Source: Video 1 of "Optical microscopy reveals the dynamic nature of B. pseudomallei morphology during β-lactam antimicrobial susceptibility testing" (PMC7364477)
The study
The authors use automated optical microscopy (oCelloScope) to follow Burkholderia pseudomallei strains in broth with or without β-lactam antibiotics, below, at and above the minimal inhibitory concentration (MIC), and ask how cell shape relates to drug susceptibility.

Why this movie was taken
It follows the multidrug-resistant strain Bp1651 in cation-adjusted Mueller Hinton broth with imipenem below its MIC (MIC 32 µg/ml; the exact concentration filmed is not stated). Unlabelled, transmitted-light greyscale view of one microplate well at 35 °C, with no fluorescent marker; each image is a best-focused picture from a stack of 10 taken on a tilted plane. Single panel. The clock at top left gives elapsed time, from 00:03 to 20:03 (hh:mm). No scale bar; cells of this species are typically 5 µm or less in length without drug.

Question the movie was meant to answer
What do the number and shape of the bacteria do over about 20 h in imipenem below the MIC?

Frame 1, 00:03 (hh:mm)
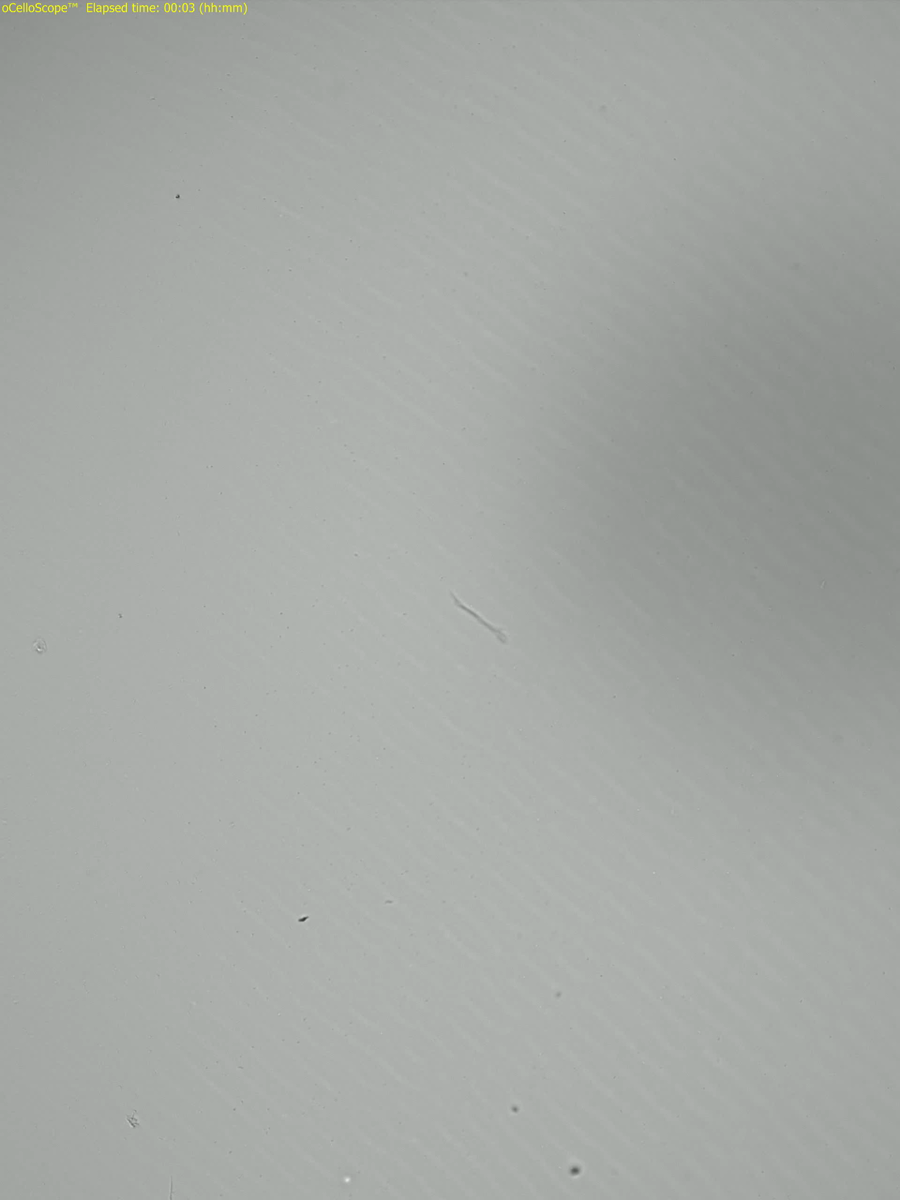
The system is a sparse inoculum of *Burkholderia pseudomallei* Bp1651, a Gram-negative rod that keeps its shape and resists turgor with a thin peptidoglycan wall. In rods generally, one set of penicillin-binding proteins (PBPs) inserts wall along the cylinder, with PBP2 as the key transpeptidase, while another, centred on PBP3, builds the septum, so cells lengthen, divide and separate. Imipenem acylates these enzymes. Studies in other Gram-negatives show that blocking PBP2 tends to give rounded cells, blocking PBP3 gives filaments, and broader inhibition leads to lysis. Against this, Bp1651 probably relies on its PenA β-lactamase, along with efflux and limited drug entry. Below the MIC, the experiment asks whether enough wall synthesis survives for the population to multiply, and whether division or shape suffers on the way.

At 3 minutes the cells have had almost no time to grow or respond, so this is the baseline. The candidate bacteria are tiny, widely scattered specks, with no chains, filaments or clusters evident, as expected for short single cells, though they are too small here to tell rods from spheres or from fine particles. The few large dark bodies and the long strand are probably debris, since they far exceed a normal cell and are present before any drug response could develop.

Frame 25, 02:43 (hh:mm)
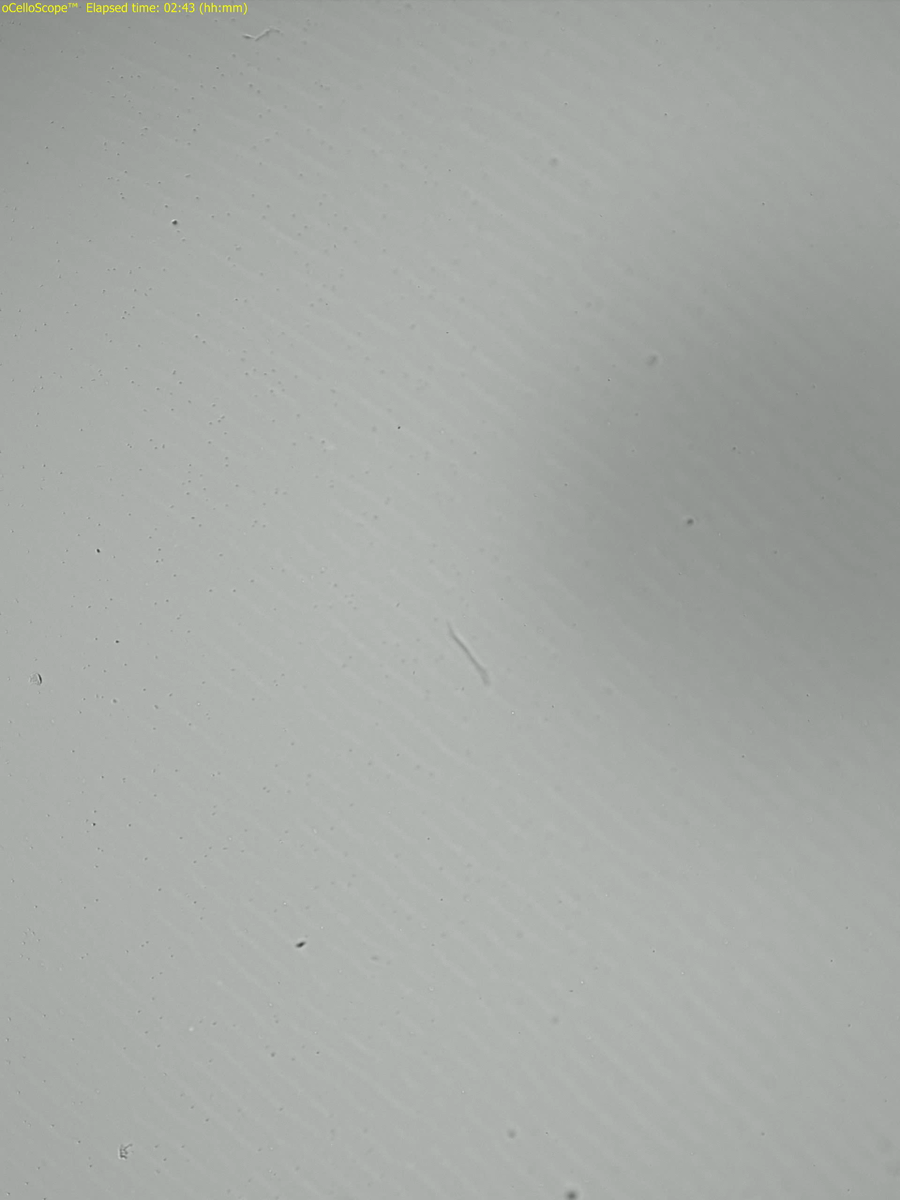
The bacteria are becoming more countable, and their bodies are already growing stouter rather than longer. By 02:43 roughly three times as many dark bodies can be picked out in the in-focus region as at 00:23, building up gradually rather than in a burst. Early division probably contributes, since 2.7 h allows a few generations if lag is short. Settling of cells into the focal plane could give the same rise and may explain the uneven distribution, so the count alone does not yet prove growth.

The typical body has also become larger and darker, while fixed particles in the well stay equally sharp, so better focus does not explain it. Nearly all remain compact points with no filaments or chains, so strong PBP3 inhibition, which would let cells elongate without septating, is not evident. Swelling or rounding from PBP2 inhibition fits better. In other wells filmed for this study (conditions not stated here), more cells are already visible as rods by about 3 h. Rods standing on end or still too short to resolve remain possible, because single outlines are only a few image points wide.

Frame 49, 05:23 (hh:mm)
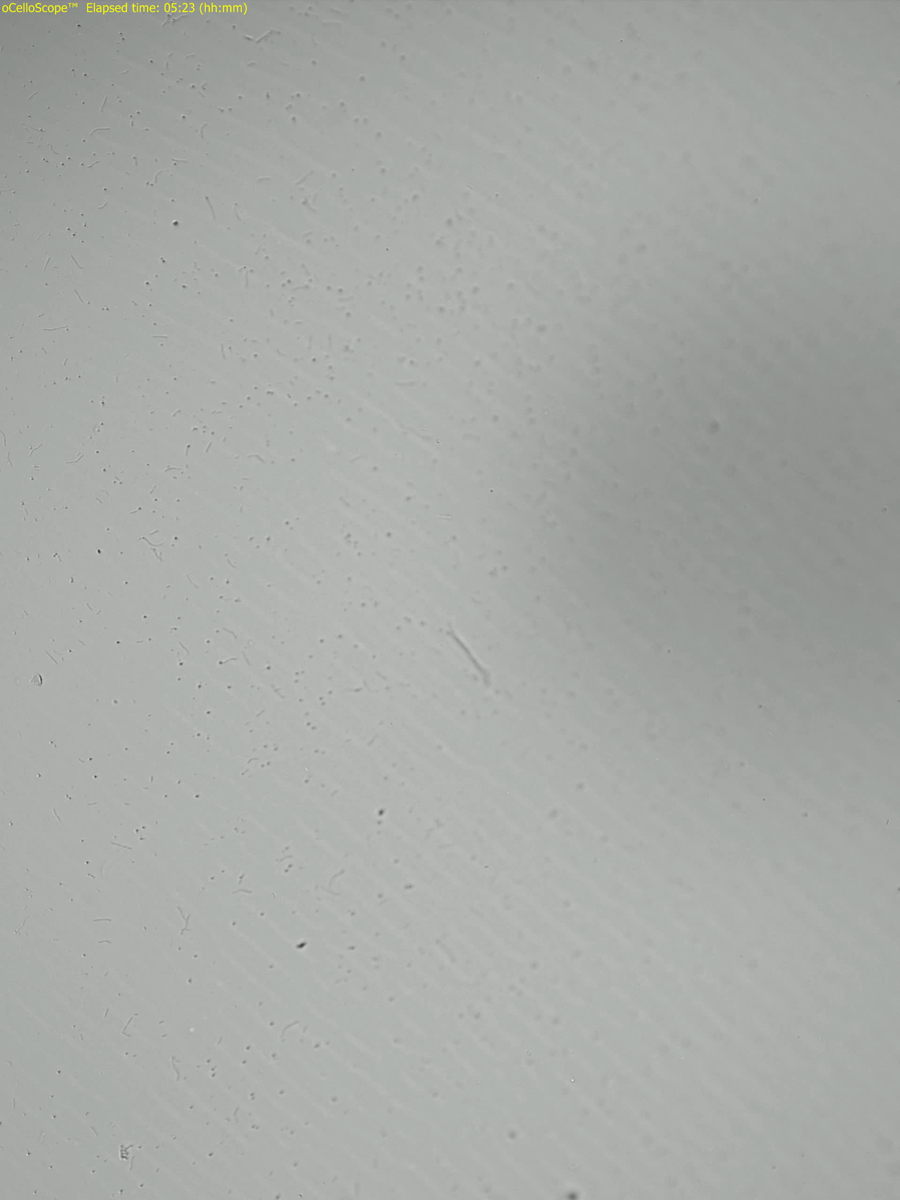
The bacteria are now making cell mass in two forms: most become larger, darker round bodies, while a minority elongate faster than they divide. The round bodies multiply about sixfold from 02:43, reach their peak near 04:43 and still outnumber clear threads several-fold at 05:23. Short thin rods appear from about 03:30, and by 05:23 some are slender threads several times longer than the early specks. Settling could add cells but could not lengthen or enlarge them, so this is real growth despite imipenem.

Rounding is the response expected when PBP2 and sidewall synthesis are blocked, and in *Pseudomonas aeruginosa* imipenem below its MIC binds most PBPs strongly but PBP3 least [PMC9927461]. The threads mean that in other cells sidewall growth continues while septation lags, through partial block of septal enzymes or an SOS-type division block. Some threads carry a dark round body at one end, more often than chance overlap would give; this may be a bulge where the wall is failing, a rounded cell growing out as a rod, or an end tilted toward the viewer.

The total number of separate bodies has already stopped rising and slips slightly after 04:43, although no burst of lysis is evident.

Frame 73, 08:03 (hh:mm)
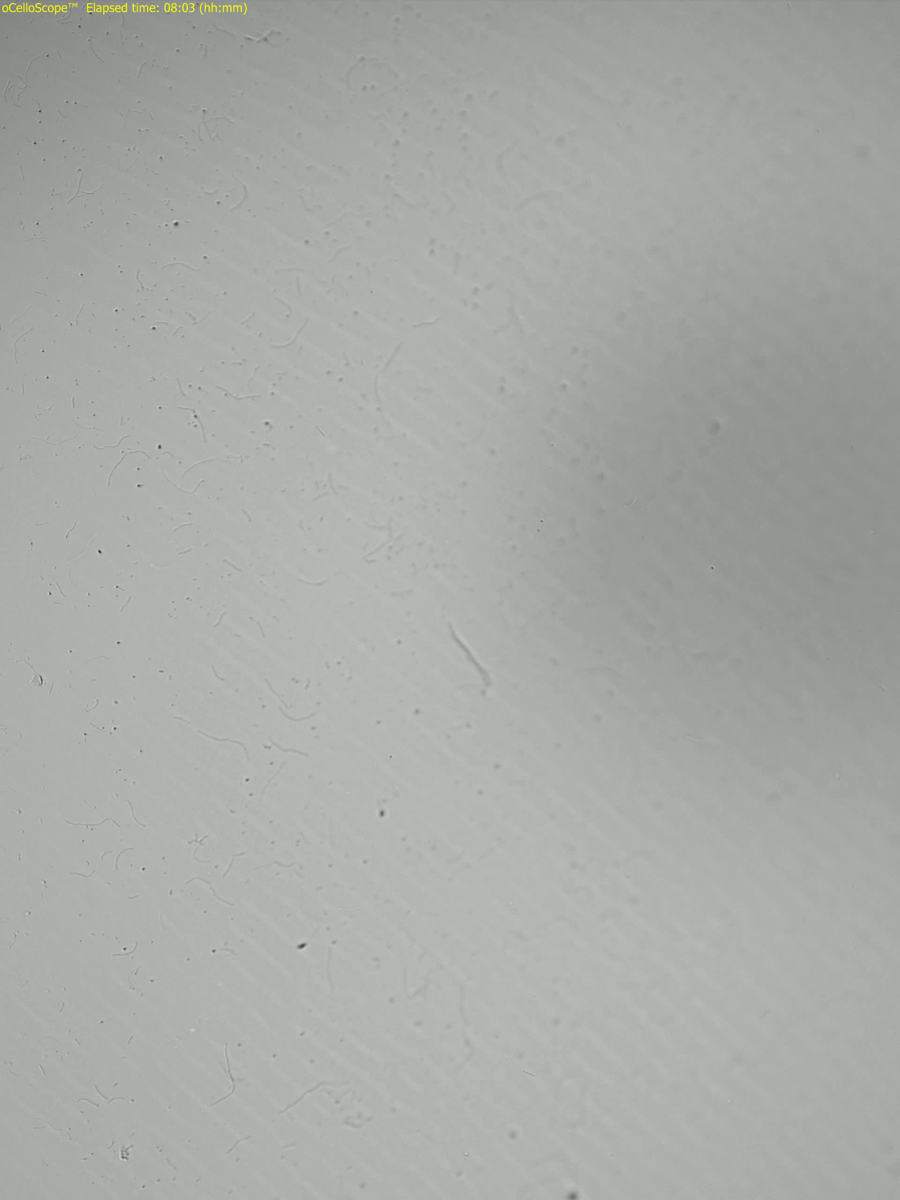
The surviving bacteria are putting most of their growth into length rather than number, while the rounded cells are being lost. The longest threads at 05:23 are roughly doubled by 08:03, and many now curve or wave, as long thin cells with a flexible wall do. Separate bodies are no more numerous than at 05:23, after a dip near 07:20, so the septation lag is deepening rather than resolving. Thin outlines along most threads suggest the elongation machinery still holds rod width there, which favours partial block of PBP3 or related septal enzymes in these cells. Chains of unseparated cells remain possible.

The round bodies fall to about half their 05:23 number, and the darkest decline most clearly. Fixed particles stay sharp, so a general focus change does not explain the loss. Imipenem lyses drug-susceptible strains of this species rapidly [PMC6299660], so lysis of rounded, wall-weakened cells is a reasonable guess; reversion to rods or drifting away would look the same, and no single cell can be followed between images 20 min apart. Some threads still carry a dark round body at one end, so wall damage and filamentation may coexist in one cell. Probably PenA is lowering the imipenem level for the cells that withstand turgor.

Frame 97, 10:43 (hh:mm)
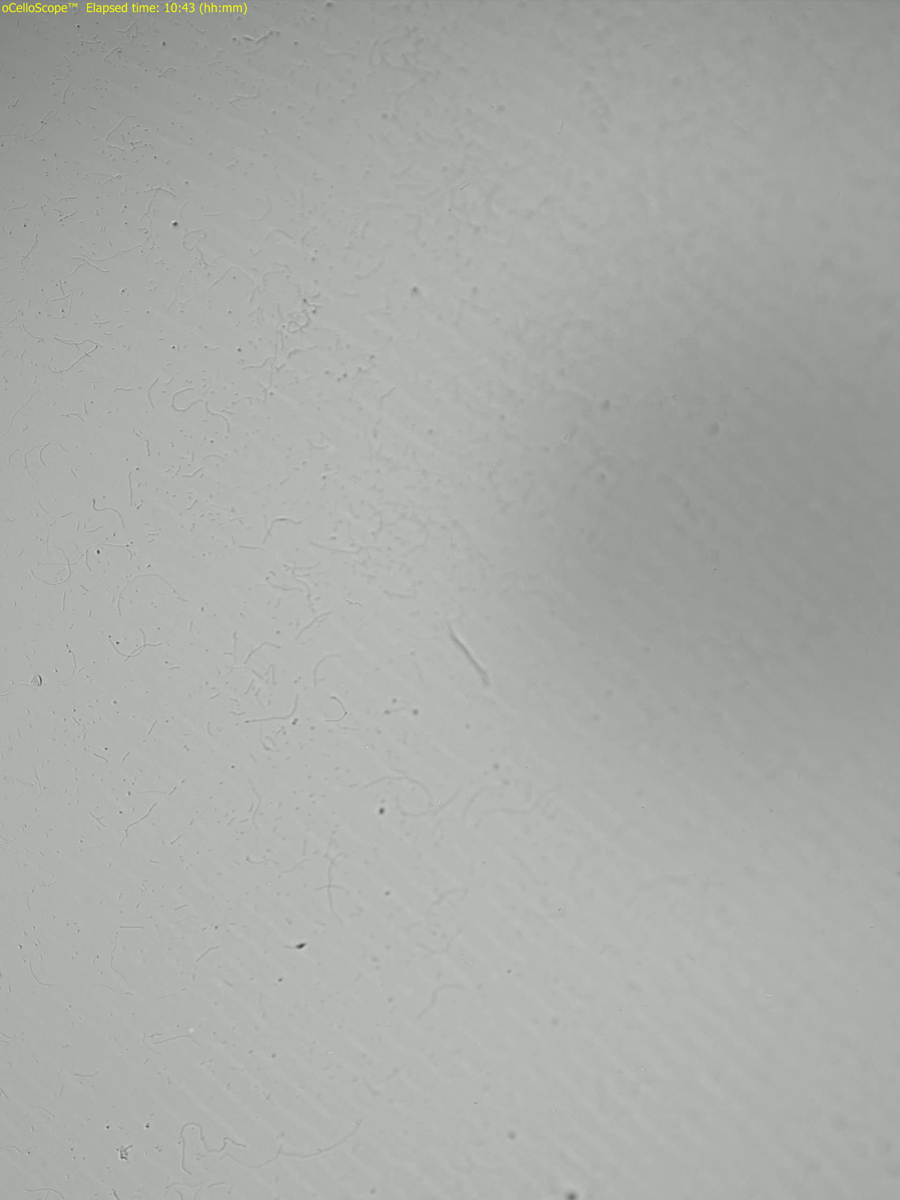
The population keeps building biomass, and division is beginning to show again beside the filaments. Separate bodies rise by about half between 08:03 and 10:43, mostly as short rods and fine specks scattered among the threads, and loose tangles appear where cells were sparser. The longest single threads loop and wave but are only about as long as at 08:03; the most extreme traces are threads crossing or lying end to end. Elongation has therefore stopped outpacing division in the population as a whole, though threads also become more numerous.

Some filaments may be dividing as PenA lowers the imipenem level, or less affected short cells may be multiplying between filaments that stay blocked. Drift, breakage, or threads only partly in focus could look similar, and no division can be followed directly.

Dark round bodies decline further, with no visible burst of lysis. A few threads still end in or touch a dark round body, so local wall weakness has probably not disappeared, although most threads keep an even width. Growth is gradual across the interval, so the cells appear to tolerate the drug rather than to have escaped it fully.

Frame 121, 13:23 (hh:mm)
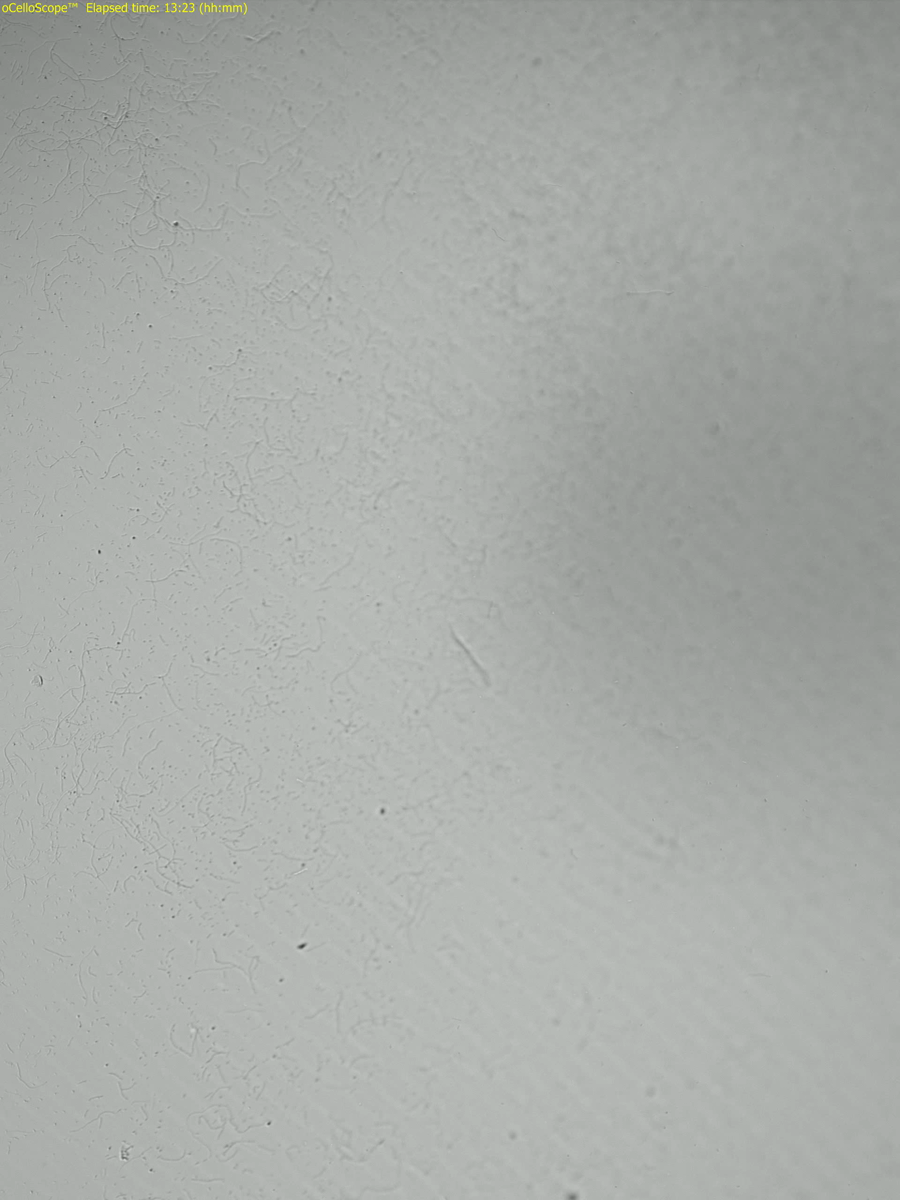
The population is now multiplying clearly: separate bodies in the in-focus region more than double between 10:43 and 13:23, a doubling time of roughly 2 h that overlap makes an underestimate of growth. Most of the gain is in short rods and fine specks, while threads also become denser and gather into loose, branching-looking tangles. The out-of-focus part of the well grows steadily more mottled, probably from cells accumulating at other depths, so local drift alone is unlikely to explain the rise. The increase is gradual, with no sudden release from inhibition.

The filaments have not given way: threads as long as the longest single ones at 10:43 are still present, many curved or joined into tangles, so septation remains impaired in part of the population. Short and long cells therefore increase side by side. That fits some filaments dividing as PenA lowers imipenem and frees septal PBPs, but fits equally well a less affected short-celled fraction growing between filaments; cells drift and cannot be followed singly.

Some specks could be cells seen end-on or fragments of lysed cells, but growth outweighs any loss. The number of dark round bodies is no longer falling.

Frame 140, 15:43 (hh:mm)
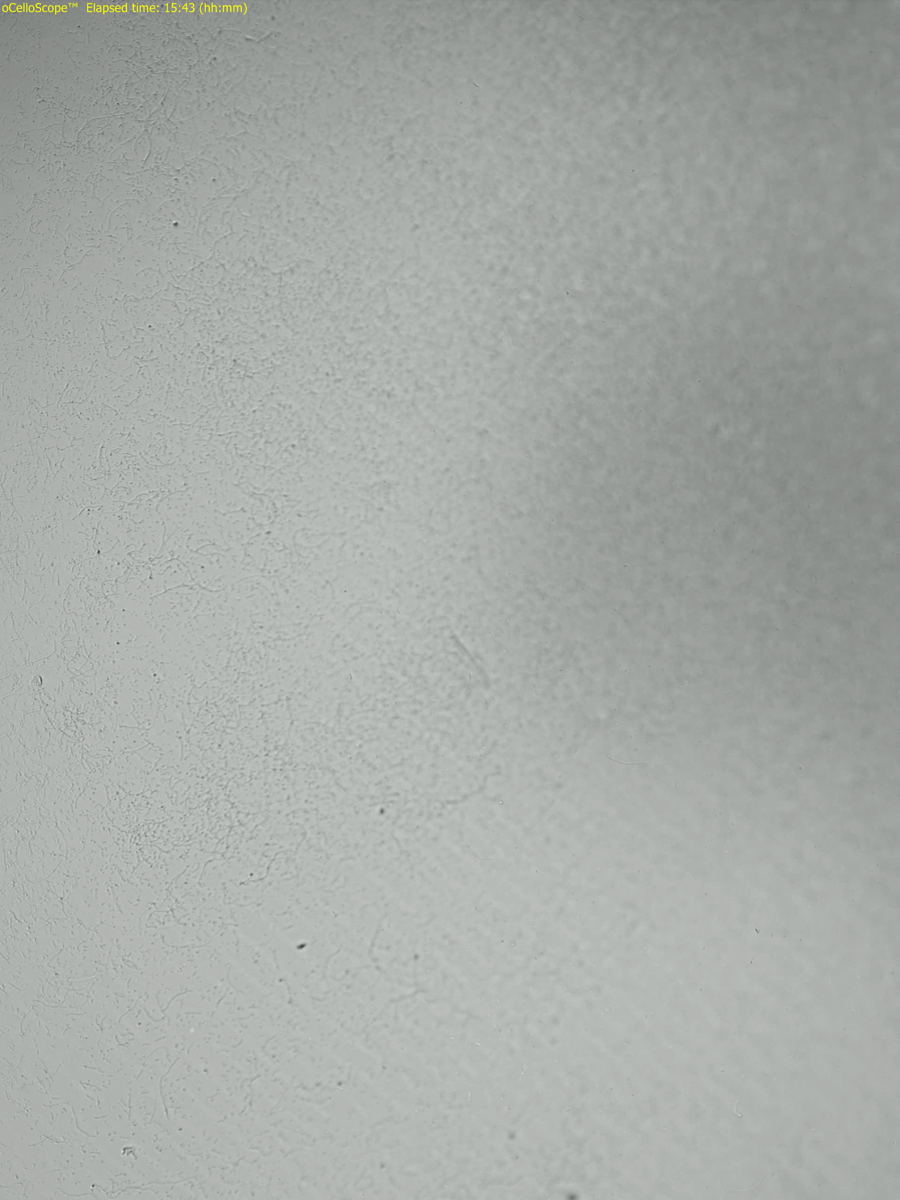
The population is now gaining mainly in cell number, and division appears to be catching up with elongation in much of it. By 15:43 short rods, specks and short thread pieces crowd the in-focus region, with separate bodies up by well over half since 13:23 despite growing overlap, while long, clearly separate filaments are fewer. The mottling of the defocused side also thickens steadily and spreads, so cells are accumulating at several depths and drift alone cannot explain the rise.

Imipenem has probably fallen enough to free septal PBPs in many cells, because a growing population supplies more PenA. Spontaneous decay may help, but probably less at this time: in one test, imipenem solutions kept up to 18 h at 37 °C still inhibited *P. aeruginosa* strongly [PMC13406044]. Outgrowth of less affected cells would look similar, and crowding may hide some long threads; no single filament can be followed through division.

Recovery is incomplete: many long, curved threads and tangles persist, especially where cells are sparser. The gradual, uninterrupted rise, with no visible wave of bursting, argues against filaments simply lysing into fragments.

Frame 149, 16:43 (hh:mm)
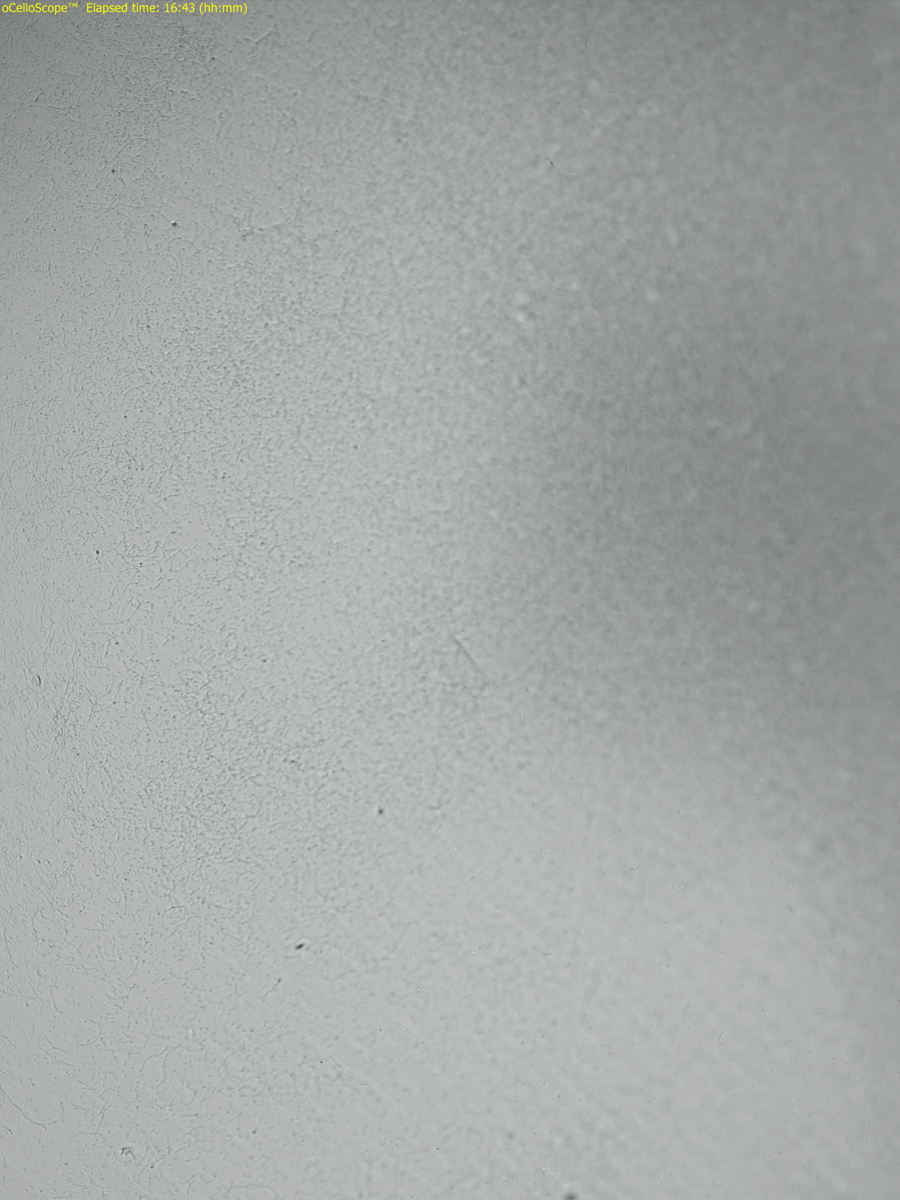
The population is still expanding, with short cells and filaments increasing together. Over this hour short rods and thread pieces fill the in-focus region into a finer, more even texture, and the tangles distinct at 15:43 partly blend into it. The mottling of the defocused side becomes coarser and spreads into areas that were smoother, so cells are probably accumulating through the depth of the broth. The rise is progressive, which fits multiplication better than a sudden drift of cells into view.

Septation clearly works in much of the population, because each round of growth adds number. A further shift from elongation to division is not demonstrated over this hour: separate bodies and total thread length both rise by about a fifth, and crowding now joins neighbouring cells in the image. Long, curved filaments remain plain where cells are sparser and within the tangles, so a fraction of the cells still lags in division. This persistent mixture is what a population with uneven drug exposure or uneven susceptibility would give, as well as one recovering at different speeds. No clearing or wave of lysis accompanies the change.

